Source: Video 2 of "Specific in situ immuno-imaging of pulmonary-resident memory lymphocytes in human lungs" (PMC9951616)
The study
The authors combine fluorescent antibodies with an optical fibre endomicroscope (KronoScan imaging system, Panoptes fibre) that records fluorescence intensity and lifetime, aiming to image tissue-resident memory lymphocytes in donated human lungs.

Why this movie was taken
It is an in vitro test before work in whole lungs. Cells from digested human lung tissue were stained with FITC anti-CD69 (green; residency marker) and PE-Dazzle anti-CD20 (red; B cell marker), spun down, resuspended in PBS and imaged through the fibre in a black 96-well plate. Excitation was 490 and 590 nm; emission 498-565 nm (green) and 620-764 nm (red). Four panels show the same field, left to right: green intensity, green lifetime, red intensity, red lifetime. Intensity colour bars run 30-80; lifetime bars 0-5 (unit not printed; probably ns), blue low to red high. The printed counter runs from frame 54 to 74; the system is described as imaging at 3 frames per second, but no elapsed time is printed. Scale bar 100 µm.

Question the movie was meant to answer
What signal, if any, do the stained cells give in each channel by intensity and by lifetime, and how do the channels compare?

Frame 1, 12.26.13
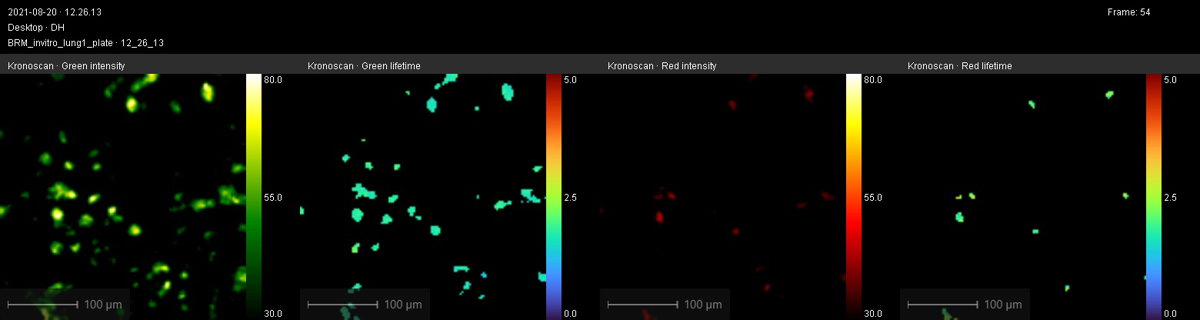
Enzyme digestion has freed these cells from human lung, so lymphocytes are probably mixed with macrophages, other cells and debris. In tissue, CD69 helps lymphocytes stay put by driving S1PR1, the receptor they use to exit, off the cell surface [PMC10154026]; it also rises with recent activation. CD20 is a B-cell membrane protein, so a cell carrying both markers would be a candidate resident memory B cell. The test asks whether fibre-collected intensity and lifetime can reveal such cells.

In PBS the cells lie singly and in small clumps. Many give signal in the FITC anti-CD69 channel, from faint to near the top of the scale, as expected if antigen or bound antibody varies between cells. Their lifetimes are much more alike, mostly 1.6-1.9 on the scale, although the faintest cells return no lifetime value, probably for lack of photons.

Only a few give weak PE-Dazzle anti-CD20 signal, with lifetimes around 1.9-2.4, and these mostly coincide with bright CD69-channel cells. They could be double-positive B cells, but FITC spillover, autofluorescent macrophages or sticky dying cells could look the same. Many bodies span roughly 15-20 µm, larger than a resting lymphocyte, suggesting macrophages, doublets or fibre blur. Without an unstained control here, signal alone cannot establish identity.

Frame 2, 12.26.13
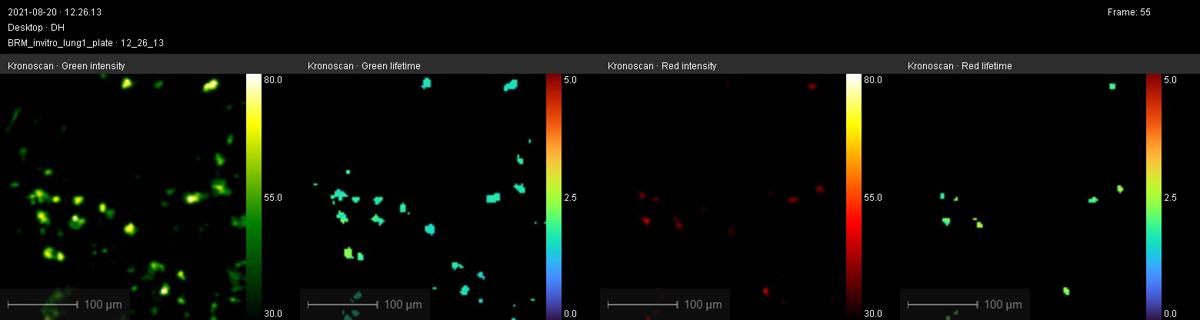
The cells are being carried passively by moving PBS. Between consecutive frames, about a third of a second if 3 frames per second holds, neighbours shift by different amounts: those on the left go roughly 20-30 µm sideways, those near the top go up to about 30 µm upward, and cells lower down barely move. Lymphocyte crawling, typically about 10 µm per minute, is far too slow; residual convection or a disturbed well is likelier. Several faint cells between them vanish, probably leaving the fibre's shallow focus.

CD69-channel lifetimes stay near 1.7 despite intensity changes, and one lower-left clump reads longer in both frames, about 2.0 and then 2.3, perhaps autofluorescence or a different FITC environment. The PE-Dazzle signal is less steady. It drops out of a still-bright CD69-channel cell near the top, and newly appears in others, some with lifetimes of about 2.5-3. Membrane CD20 cannot turn over this quickly, so these cells sit near the detection threshold, and single-frame double-positive calls are unreliable.

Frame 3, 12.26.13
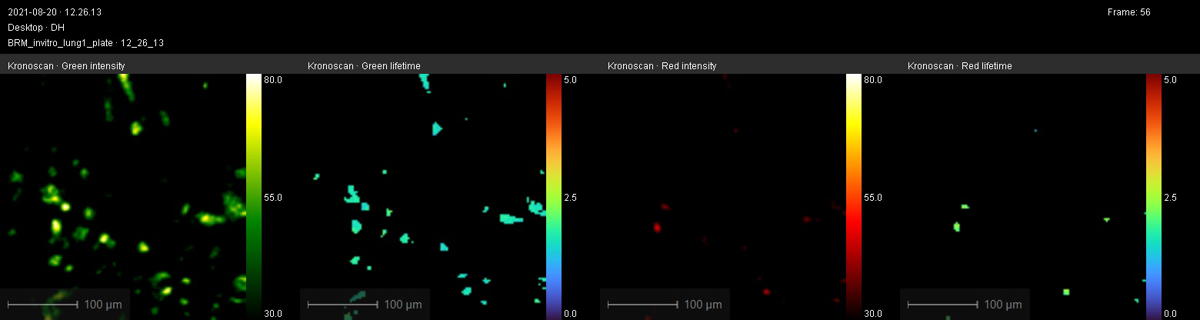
The cells are still passive cargo, now in PBS that has changed direction. Those near the top, which had been carried upward, move down by perhaps 60 µm. Cells in the middle and on the right travel together about 35 µm down and sideways, while those near the bottom barely move. This reversal fits sloshing from a disturbed well better than the steady convection suggested earlier. A dim-and-bright pair and the large right-hand clump travel as units, so they are probably adhering. Several cells at the top are drawn into streaks along the flow, probably movement during the scan rather than crawling polarity.

CD69-channel lifetimes now sit mostly at 1.5-1.8; the longer clump has fallen back to about 1.8, so its cause remains unresolved. PE-Dazzle anti-CD20 signal persists in a nearly stationary lower cell and probably two drifting left-hand cells, making these better double-positive candidates. Their PE-Dazzle lifetimes are about 2.2. Most of the longest PE-Dazzle lifetimes disappear, as expected if they came from photon-poor cells.

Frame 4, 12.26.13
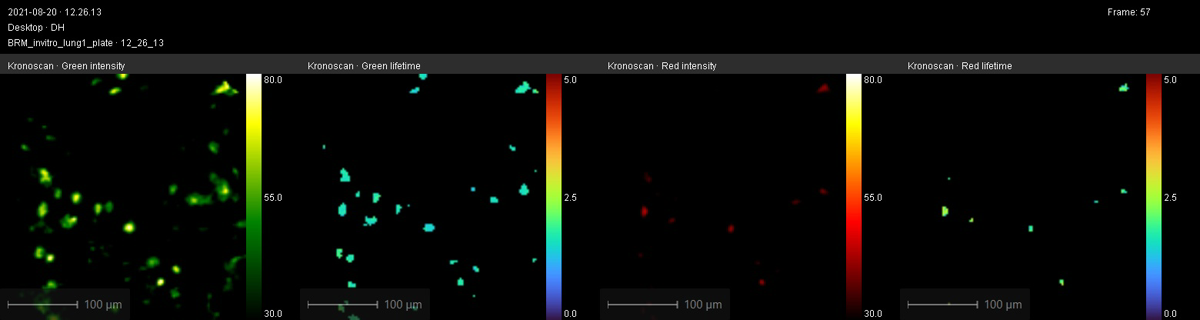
The cells are swept back the way they came, a second reversal that strengthens the sloshing reading. The right-hand clumps and the bright central cell move about 30-35 µm up and sideways, while a lower cell moves about 14 µm and a top cell probably about 60 µm. A rigid shift of the fibre would not give that gradient alone, although tip wobble during the scan could contribute. Probably the same dim-and-bright pair rotates and separates slightly, so I would soften the earlier adhesion claim.

PE-Dazzle anti-CD20 signal stays with the lower cell and a left-hand cell. The left-hand cell reads about 2.3 against 1.65 for FITC, a gap wide enough to favour a second emitter, PE-Dazzle or autofluorescence. The lower cell reads only about 2.0 against 1.75, and the brightening central cell and an angular clump at top right show the same modest gap of 0.2-0.4. Nearly every measurable cell has a gap of that size, so it may be an offset between the detection channels rather than evidence for or against FITC spillover.

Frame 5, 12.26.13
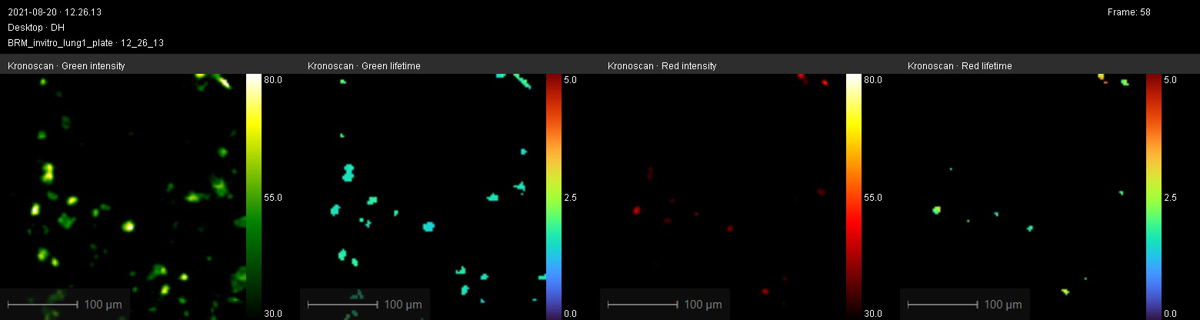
The PBS has slowed across much of the well. The central cell holds its position and the right-hand clumps shift only about 5 µm, against 30 µm in the last step. Left-hand and lower cells still drift about 10-15 µm in different directions, so the flow is probably near a turning point or dying away rather than fully stopped. At the top, two cells leave view and others enter. The angular clump now appears as a narrow streak, more likely tumbling or being sheared during the scan than changing shape actively.

PE-Dazzle anti-CD20 signal stays with the left-hand and lower cells, at about 2.3 and 2.6, while their CD69-channel lifetimes are about 1.6. The lower cell's gap has tripled in one frame, so a single-frame lifetime from so few photons is a weak guide. The central cell is about as bright for FITC as the left-hand cell but gives weaker PE-Dazzle signal, which argues against proportional FITC spillover alone. A cell entering at the top edge reads about 3 in the PE-Dazzle channel; PE-Dazzle, autofluorescence or a poor lifetime fit could each explain that.

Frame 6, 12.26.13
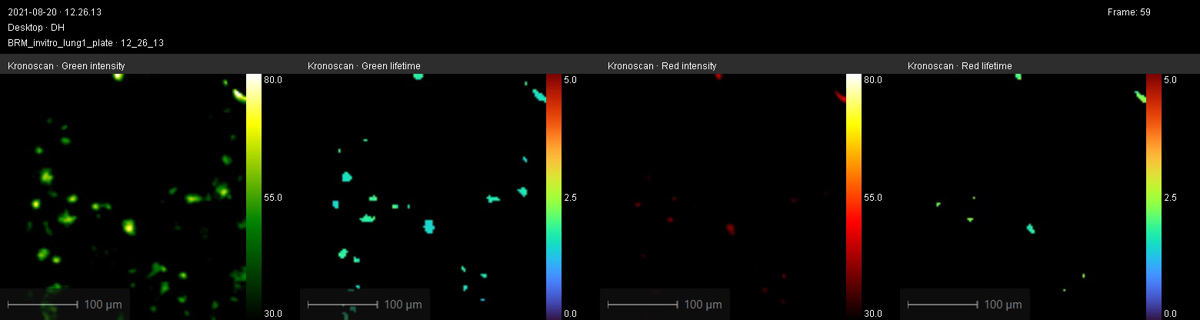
The PBS is nearly still across the lower half, but a current persists at the top. The central cell and right-hand clumps stay within a few µm of their previous positions, while the narrow bright body, if it is the same one, is carried about 30 µm toward the field edge and now looks curved, consistent with passive tumbling or distortion during the scan.

The left-hand and lower double-positive candidates dim in both channels together, leaving only isolated specks of PE-Dazzle lifetime, too few to interpret. Joint loss fits cells sinking or rotating out of the shallow focus, not loss of CD69 or CD20. The central cell now gives clearer PE-Dazzle-channel signal than either, so my earlier intensity argument against spillover weakens. Its PE-Dazzle lifetime is about 1.7 against 1.5 for FITC, one of the smallest gaps, as spillover would give. The edge body reads about 2.2 in that channel but 1.6 for FITC, favouring a second emitter, whether PE-Dazzle or autofluorescence.

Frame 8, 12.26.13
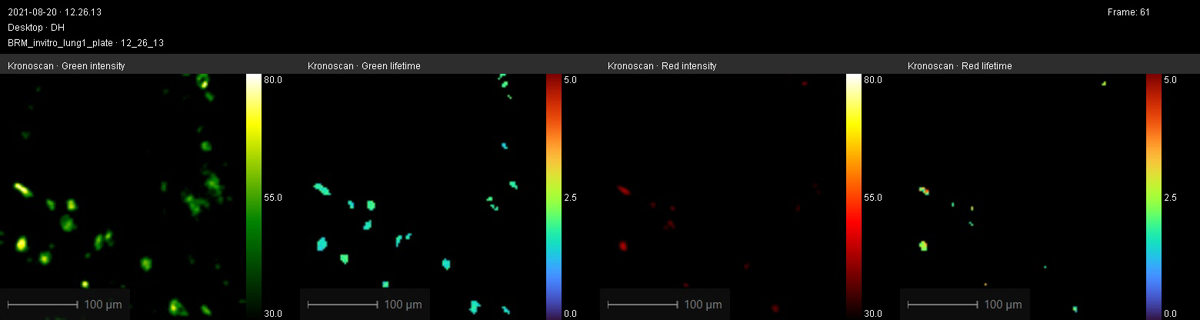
The PBS current pauses, then picks up again, so the earlier calm was a turning point rather than the flow dying away. Most cells first hold within a few µm. Then the central cell is probably carried about 60 µm and a close pair about 35-40 µm, both downward, while two left-hand cells barely shift. Such unequal movement fits shear between fluid layers, though jumps this large make identities uncertain.

Two bright bodies now at the left edge give the clearest two-marker evidence so far. They read about 1.5 and 1.8 for FITC anti-CD69, but about 2.5 and 3.0 in the PE-Dazzle channel, with longer patches in the elongated one. That gap of about 1 is far wider than the 0.2-0.4 seen in most cells, so a second emitter is likely, either PE-Dazzle or autofluorescence. A compact, roughly 10 µm cell below is bright for FITC yet almost blank for PE-Dazzle, as a CD69-positive non-B lymphocyte would be. The elongated body, about 30 µm long, is probably a doublet or motion-stretched.

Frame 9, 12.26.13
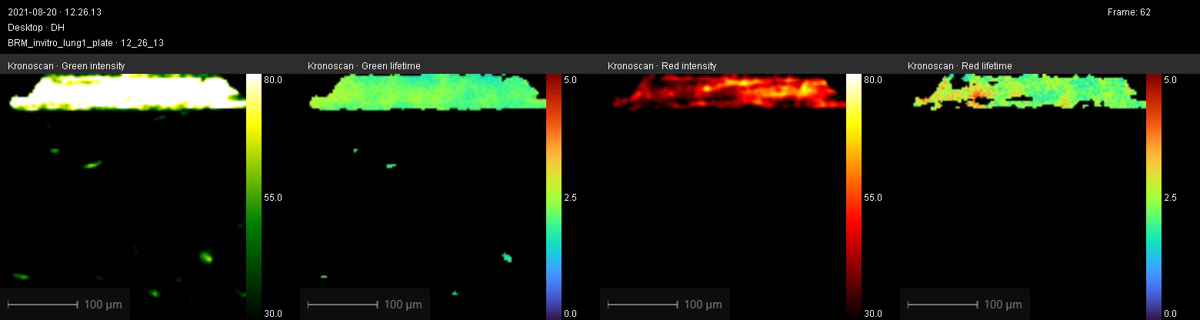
The cells are disturbed by a sudden event at the fibre: signal floods both channels, and those I had been following are almost all displaced from view. The few remaining cells are flattened sideways, which fits fast flow or a jerk of the fibre tip rather than active elongation.

The flood is probably not a body with the shape shown. Its slanted ends match the outline of the fibre's field, and it stops across the whole width along one scan line, so the entire field was bright for about the first 15% of the scan, some 50 ms if 3 frames per second holds. Similar flat-edged bands appear in the companion recordings of the same digest and of blood cells, so a lung tissue fragment is not needed to explain it. The tip may have swept against pelleted cells, trapped antibody or the well surface, or stray light may have entered; the movie does not say which.

The flood saturates the FITC display at a lifetime near 2.1, against about 1.7 in single cells. Its PE-Dazzle-channel signal is the strongest yet, at about 2.2 in its brightest parts and longer in dimmer ones. With no cells resolved in it, this brightness does not indicate CD20-positive B cells. The remaining cells show only FITC-channel signal.

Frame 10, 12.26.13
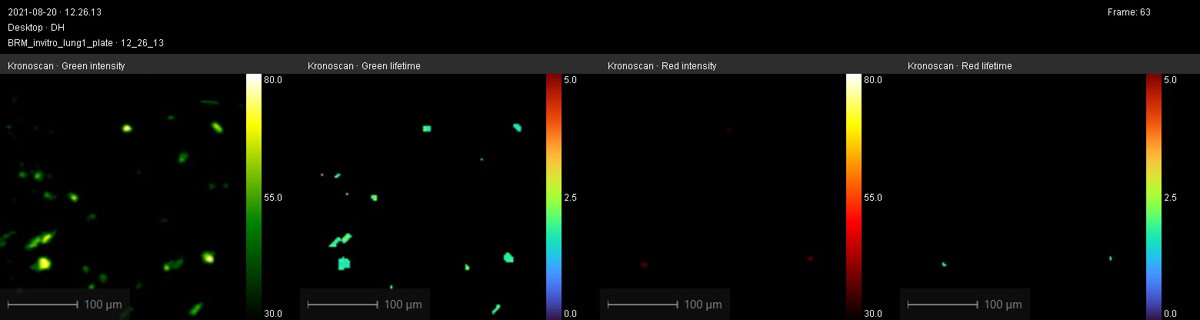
The flood of signal is gone within one frame, and PBS or a shifted fibre tip has brought many separate cells into focus. Because the population in view is largely new, the event probably moved fluid or fibre and was not only a change in light. Most cells are compact again, so the earlier sideways flattening came from motion. A thin streak near the top and slanted bodies at lower left suggest some motion remains. One bright lower-right cell lies within about 20 µm of where one lay before; if it is the same cell, the displacement was uneven across the field.

The newcomers vary widely in FITC anti-CD69 brightness, yet their lifetimes return to about 1.8, so the longer value belonged to the flood. PE-Dazzle-channel signal is only a trace in some of the brightest FITC cells, although cells just as FITC-bright gave clearer PE-Dazzle signal earlier. The difference suggests these lack the second emitter, but it also shows that FITC spillover alone is weak at this brightness. So few photons cannot exclude dim B cells. Most cells here look like CD69-channel-only cells.

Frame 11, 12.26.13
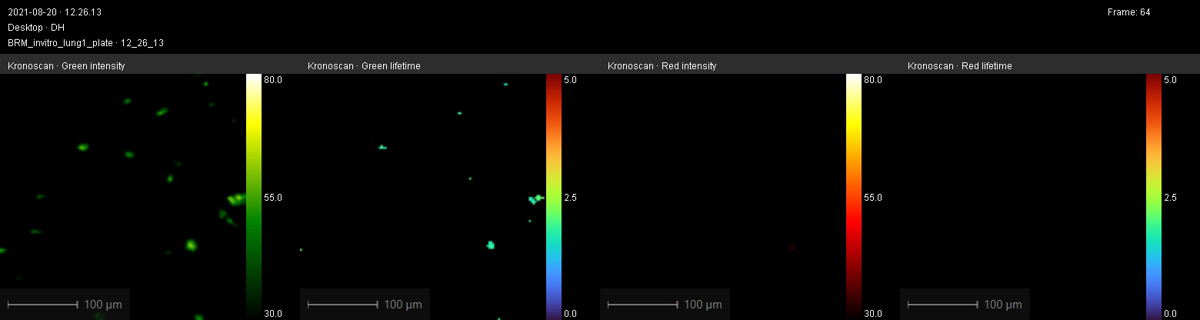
The cells are still being exchanged by moving PBS, so this is largely a new sample. The brightest left-hand cells and the slanted pair beside them are gone, carried away or out of the shallow focus, and the remaining cells are sparser and mostly dimmer. The bright lower-right cell may be the same one, shifted about 30 µm up and sideways, but other matches are too uncertain to map the flow. Two faint left-hand cells look flattened, probably by motion during the scan. A small clump enters at the right edge; nothing shows whether its cells adhere or merely overlap.

FITC anti-CD69 lifetimes are about 1.7-2.0 in this new set, including the clump, while the faintest cells return none. PE-Dazzle anti-CD20 channel signal is only a trace at the lower-right cell, with no lifetime to distinguish CD20 from spillover. The clump, similarly bright for FITC, shows none, but a signal this near threshold cannot settle the matter. These remain CD69-channel-only cells, without identifiable B cells.

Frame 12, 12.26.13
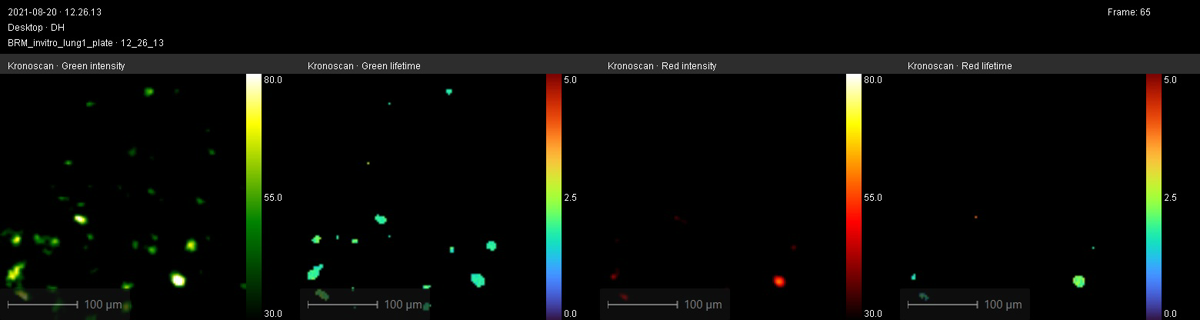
PBS carries another set of cells into the fibre's shallow focus, most of them across the lower half, while the right-edge clump disappears. The earlier lower-right cell probably stays within a few µm, keeping its trace of PE-Dazzle-channel signal, so the exchange is again uneven. An irregular group, at least 25 µm across, enters at lower left; digestion aggregates or overlapping cells could explain it.

A newly arrived lower cell is the best two-marker candidate in several frames. It saturates the FITC anti-CD69 display and gives the strongest PE-Dazzle-channel signal of any single cell so far. Another cell also nears FITC saturation yet gives almost no PE-Dazzle-channel signal, arguing against simple spillover, although clipping hides how much their FITC differs. The candidate's lifetimes, about 1.8 for FITC and 2.2 in the PE-Dazzle channel, do not help, because a gap of this size is common to most cells. At roughly 20 µm across, it could be a CD20-positive B cell enlarged by blur, a doublet or an autofluorescent macrophage. The lower-left group's PE-Dazzle-channel signal is weak and its lifetimes, near 1.6, rest on few photons.

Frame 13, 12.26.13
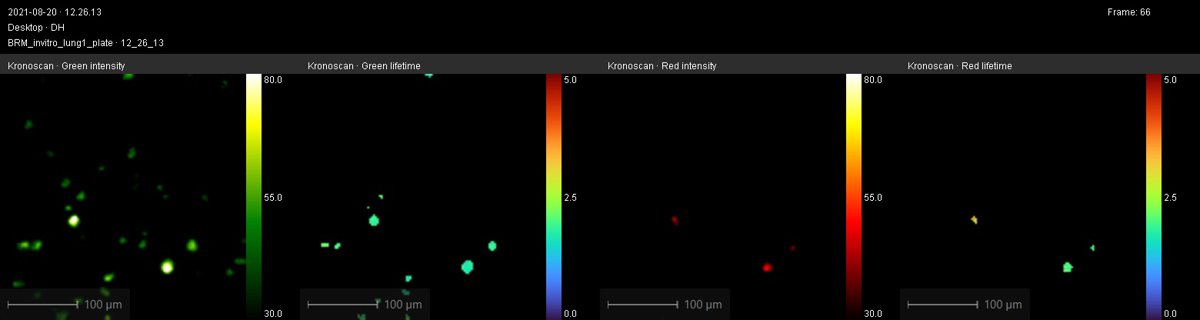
PBS now carries much of the sample in one direction, sideways and up, with the cells again passive. The two-marker candidate moves about 25 µm and a nearby lower cell probably about 30 µm, while a recognisable group of three dimmer cells drifts about 17 µm and the bright central cell only 10 µm. The dimmer right-hand cell barely moves, so the flow is still uneven. The irregular lower-left group is gone, probably carried over the nearby edge, leaving its composition unresolved.

The candidate still nearly saturates the FITC anti-CD69 display, but its PE-Dazzle-channel signal falls by about half. Its lifetimes hardly change, at about 1.7 for FITC and 2.0 in the PE-Dazzle channel, so the loss probably reflects focus or rotation and leaves both spillover and CD20 possible. The central cell, nearly blank before, gains weak PE-Dazzle-channel signal reading about 3. Its change of outline suggests rotation or refocusing, but so small a patch could equally be a photon-poor lifetime fit.

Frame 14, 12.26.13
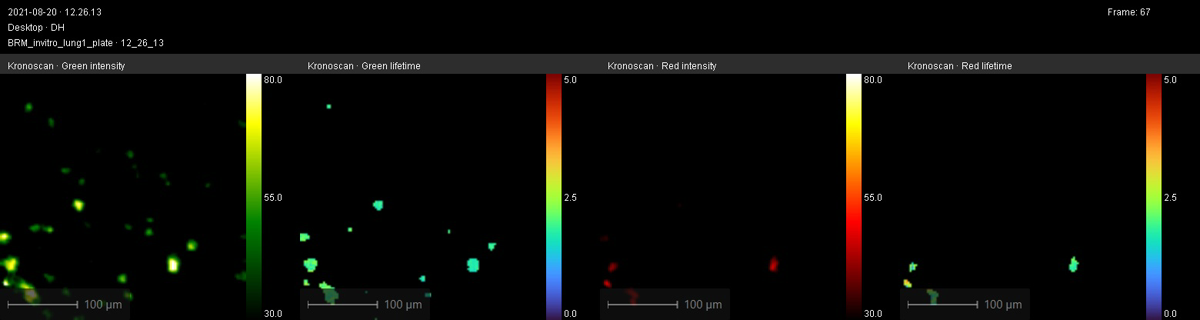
PBS keeps carrying the cells upward with a slight sideways drift, and a cluster comes into view at lower left. The left-hand pair moves nearly 30 µm and the central cell and the group of three about 20 µm, while the two-marker candidate moves only about 9 µm and the right-hand cell stays put, so the flow still weakens across the field. The cluster's bright bodies appear linked by dim material over at least 50 µm, as an aggregate or tissue fragment would look, though overlap is possible.

FITC-channel lifetimes in the cluster are about 2.0-2.2, above the 1.7-1.9 of single cells, perhaps from added autofluorescence. Its PE-Dazzle-channel signal mostly reads near 2, but one small bright body reads about 2.9 against 2.2 for FITC, a possible second emitter and not necessarily CD20. The central cell dims for FITC and loses its PE-Dazzle-channel signal, so its reading near 3 was probably photon-poor. The candidate reads about 1.9 against 1.7, too close to separate CD20 from spillover.

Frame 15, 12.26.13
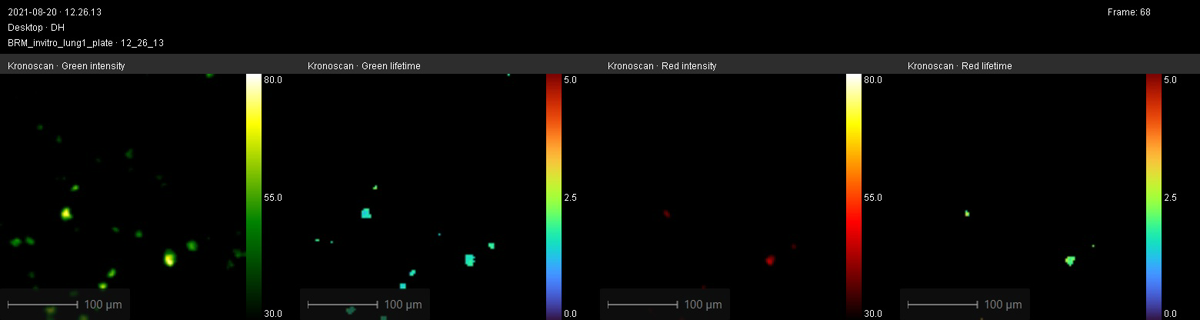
PBS now carries most cells toward the edge where the cluster lay, while their upward drift largely ends. The cluster goes out of view, probably swept over that edge, leaving its composition unresolved. What is probably the left-hand pair moves about 30 µm sideways and down, and the central cell about 20 µm the same way. Two of the group of three shift mainly sideways, by roughly 15-20 µm, while the third fades or is lost. The candidate moves only about 9 µm and the right-hand cell stays put, so the flow is still sheared.

The candidate dims for FITC anti-CD69 and more strongly in the PE-Dazzle channel, but it still gives clearly more PE-Dazzle-channel signal than the central cell, which is almost as FITC-bright. Neither display is clipped now, so proportional spillover alone fits poorly; PE-Dazzle or autofluorescence is plausible. Its lifetimes, about 1.7 for FITC and 2.0 for PE-Dazzle, stay within the usual gap. The central cell also regains a weak PE-Dazzle-channel patch near 2.5. Its return makes a purely chance reading less likely, but the few photons cannot establish CD20.

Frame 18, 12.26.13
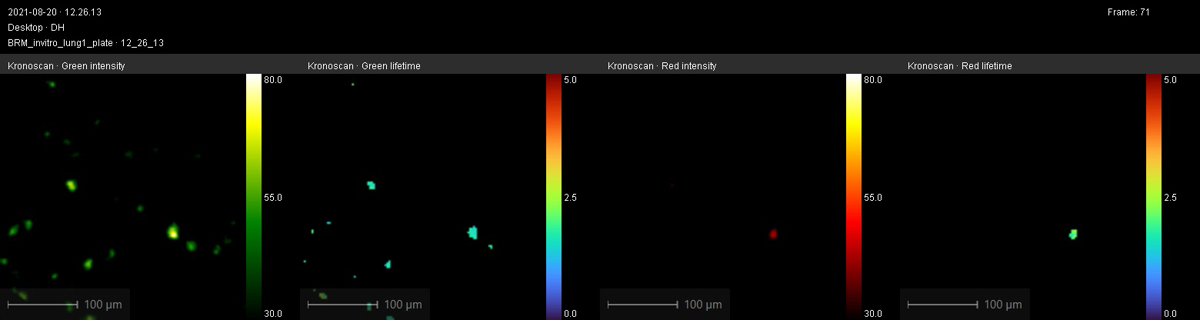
PBS carries the cells upward again, in bursts: the two-marker candidate moves about 25 µm, nearly pauses, then moves another 15 µm, and the other bright cell to its left follows a similar course. The dimmer right-hand cell stays fixed while the candidate passes within a few tens of µm. It is therefore probably stuck to the fibre face or in slower fluid near it, which would also explain its earlier stillness. Two lower cells spread from about 22 to 37 µm apart, so shear separates them and they are unlikely to be attached.

The candidate's FITC anti-CD69 and PE-Dazzle-channel signals rise together, then dim together, as expected when a cell crosses the focus. Its PE-Dazzle-channel lifetime varies only between about 1.9 and 2.1 while FITC stays near 1.6, a change small enough to be fit noise. The left-hand cell's PE-Dazzle-channel signal drops to a trace even while FITC nears saturation, so that double-positive call weakens. The candidate's persistent signal still argues against simple spillover, without proving CD20.

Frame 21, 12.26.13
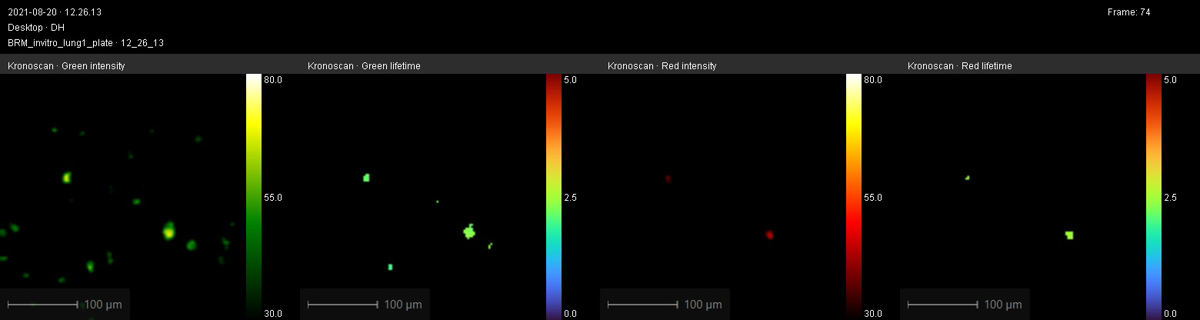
The PBS makes a smaller back-and-forth swing that still carries the cells passively. The two-marker candidate and the left-hand cell first rise about 12-14 µm, then reverse by the end, while two lower cells swing sideways by about 10-20 µm and return. The dimmer right-hand cell stays fixed throughout, strengthening the case that it is held at the fibre face.

FITC anti-CD69 lifetimes stay near 1.6, then lengthen in the last frame to about 2.0-2.3 in every measurable cell at once, and the candidate's PE-Dazzle-channel lifetime lengthens from about 1.9 to 2.4 with them. Separate cells have no reason to change together, so this is probably a measurement shift; a companion recording of the same lung digest shows a similar shared lengthening. Only differences within one frame are useful, and here the candidate's gap shrinks to about 0.1.

The candidate's PE-Dazzle-channel signal fades while FITC stays bright, which argues against simple spillover. It recovers only in that last frame, when the left-hand cell's PE-Dazzle-channel signal also strengthens, so the recovery may belong to the same detection change. Both cells remain unconfirmed as CD20-positive B cells.

